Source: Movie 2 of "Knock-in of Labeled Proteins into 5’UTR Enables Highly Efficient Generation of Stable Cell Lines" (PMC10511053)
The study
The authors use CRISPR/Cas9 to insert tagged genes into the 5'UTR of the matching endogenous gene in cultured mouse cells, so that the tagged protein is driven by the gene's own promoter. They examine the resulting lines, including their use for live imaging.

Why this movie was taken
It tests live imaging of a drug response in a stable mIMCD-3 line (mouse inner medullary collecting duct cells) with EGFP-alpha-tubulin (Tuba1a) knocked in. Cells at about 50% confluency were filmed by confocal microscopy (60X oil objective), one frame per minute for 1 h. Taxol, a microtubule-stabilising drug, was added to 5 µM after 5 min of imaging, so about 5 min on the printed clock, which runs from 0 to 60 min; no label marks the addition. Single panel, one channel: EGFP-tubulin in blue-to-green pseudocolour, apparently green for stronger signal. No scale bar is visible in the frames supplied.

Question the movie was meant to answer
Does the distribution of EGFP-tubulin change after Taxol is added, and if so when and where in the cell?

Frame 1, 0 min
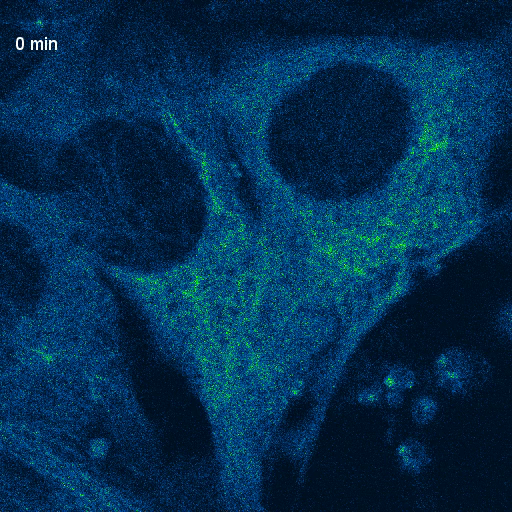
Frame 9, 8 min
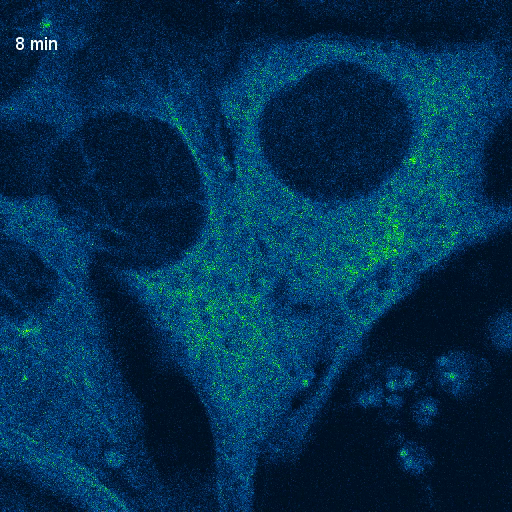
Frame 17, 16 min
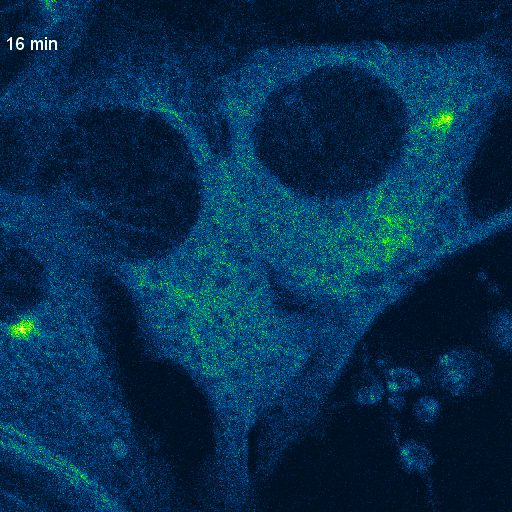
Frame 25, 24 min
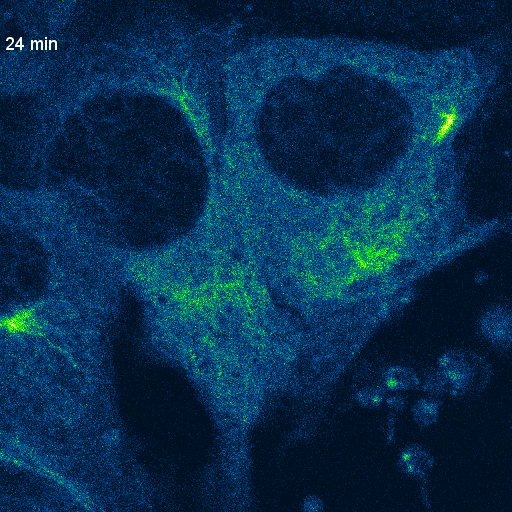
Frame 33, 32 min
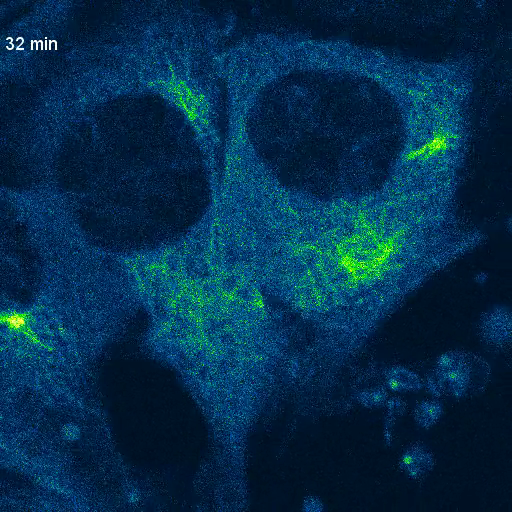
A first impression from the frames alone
Focus-like tubulin accumulation precedes cytoplasmic bundling, with a small stagger between cells. Seen: single compact spots brighten about 1 to 11 min after Taxol was due. The upper-edge cell goes first, then the right and left cells, while the rest of the cytoplasm stays hazy. Coarse strands appear only from about 21 min. Established: in interphase cells Taxol is usually described as promoting bundles not attached to centrosomes, so an early phase at one spot per cell is notable. Inference: existing nucleation or minus-end sites may capture dimers first, before free bundles compete for them. The stagger could reflect local drug arrival or centrosome state.

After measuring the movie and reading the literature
Taxol brightens one tubulin spot per cell first
Within about four minutes of Taxol, one spot, probably the centrosome, starts brightening in three cells at nearly the same time, and in the two cells that stay in view coarse microtubule strands come later, as the authors already reported.

The order in the title holds for the cells that can be tested, but the stagger between cells does not, and the authors have already published the order. The tests that would settle cause cannot be run: the movie has no vehicle control, centrosome marker or z-stack.

In three cells a single spot, beside the nucleus in the left and right cells, brightens soon after Taxol. The left and right spots rise 3.07- and 3.11-fold by clock 14-17 min and the upper spot 1.98-fold by 8-11 min, before it reaches the frame edge. None of 562 clean random tracks in the cytoplasm rises as much (maxima 1.86 and 1.65). Background, field mean and debris sharpness stay steady. A weaker spot is already present before Taxol in two of the three. The large-left-nucleus cell shows none in this plane.

Strands come later in two of two testable cells. In the right cell strand signal starts at 20-27 min in eight of nine settings; in the left cell, away from the focus, at 51 min in seven of nine, with one contrary setting at 8 min. Strands radiating from the left focus itself are visible from about 20-26 min. The upper cell cannot be tested.

Two measurements count against a simple reading. A broad patch below the right nucleus passes threshold at 6 to 12 min depending on strictness, so its start is not clearly later than the focus; it is weaker and slower, 1.15-fold against 2.81-fold at 14 min. And the onset test is lenient, passed by 30% of null tracks. Onsets of 8, 8-9 and 9 min, sampled once a minute, therefore give no order between cells.

The best explanation is that the centrosome gains polymer first once Taxol favours assembly, with free bundles building more slowly. Position, one spot per cell and the aster shape fit; identity and mechanism are inferred. Motors gathering stabilised microtubules, or vertical movement in the right cell, could contribute. Competition from free bundles is not shown: the right focus fades after about 30 min but the left persists.

The paper states that intense microtubule formation occurs around centrosomes within minutes of Taxol, with cytoplasmic networks thereafter, and marks two of these spots in Fig. 5G. The nearest other paper opened shows late paclitaxel bundling with no obvious single organising centre, matching only the later phase. What is left is measured timing in one field: real, but already in the source paper.

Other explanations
1. Spots moving into the focal plane: for, the right spot travels about 60 px and is unclear before 8 min; against, three cells within about a minute, two visible beforehand, debris sharpness steady, though debris cannot test movement of a centrosome inside a cell. About 8% as the main cause.
2. Gathering of stabilised microtubules by motors, without new nucleation: summed excess rises, but supply from other planes is not excluded. This is a rival to the mechanism, not to the centrosomal site; about 25% as a contributor.
3. Mechanical, temperature or vehicle response to the addition: untested, no control. About 7%.
4. Display, bleaching, compression or local-maximum tracking artefact: steady controls and 562 null tracks. Under 2%.
5. Real stagger between cells: onsets 8, 8-9, 9 min at one-minute sampling, one cell censored. About 10%.

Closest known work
Nearest: PMC10511053 (source, opened in passages), the same movie and the same order, centrosome first then cytoplasm. Left as new: only the measured times, the pre-existing spots in 2 of 3 cells, and the lack of a demonstrable stagger.
PMC12863304 (opened in passages): 5 nM paclitaxel, 16 h; perinuclear bundles with no single obvious MTOC; fixed and late, no early focus phase.
PMC2586653 (opened in passages): Jurkat, 1 µM taxol, 30 min; centrosome still recognisable as the convergence of microtubules; no early time course.
PMC3246457 (opened in passages): 48 h taxol in muscle cells; different question.
PMC348803: tried from memory, not in the open collection, untested. Searches 16-18, 21-23, 25, 26 showed no closer open paper.

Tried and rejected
First automatic tracks lost the right spot at 11 min and locked on the clock for the upper spot; redone with hand seeds and the clock masked. The redone right track fails after 28 min, so late right values come from checks. The first null test was contaminated by tracks that could walk into the foci (maximum 4.49x); repeated after removing 38 captured tracks. The onset threshold was kept only for timing, since 30% of null tracks pass it. Global focus, bleaching and scaling changes rejected. Stagger tested and not supported. Movie 1 is no control.

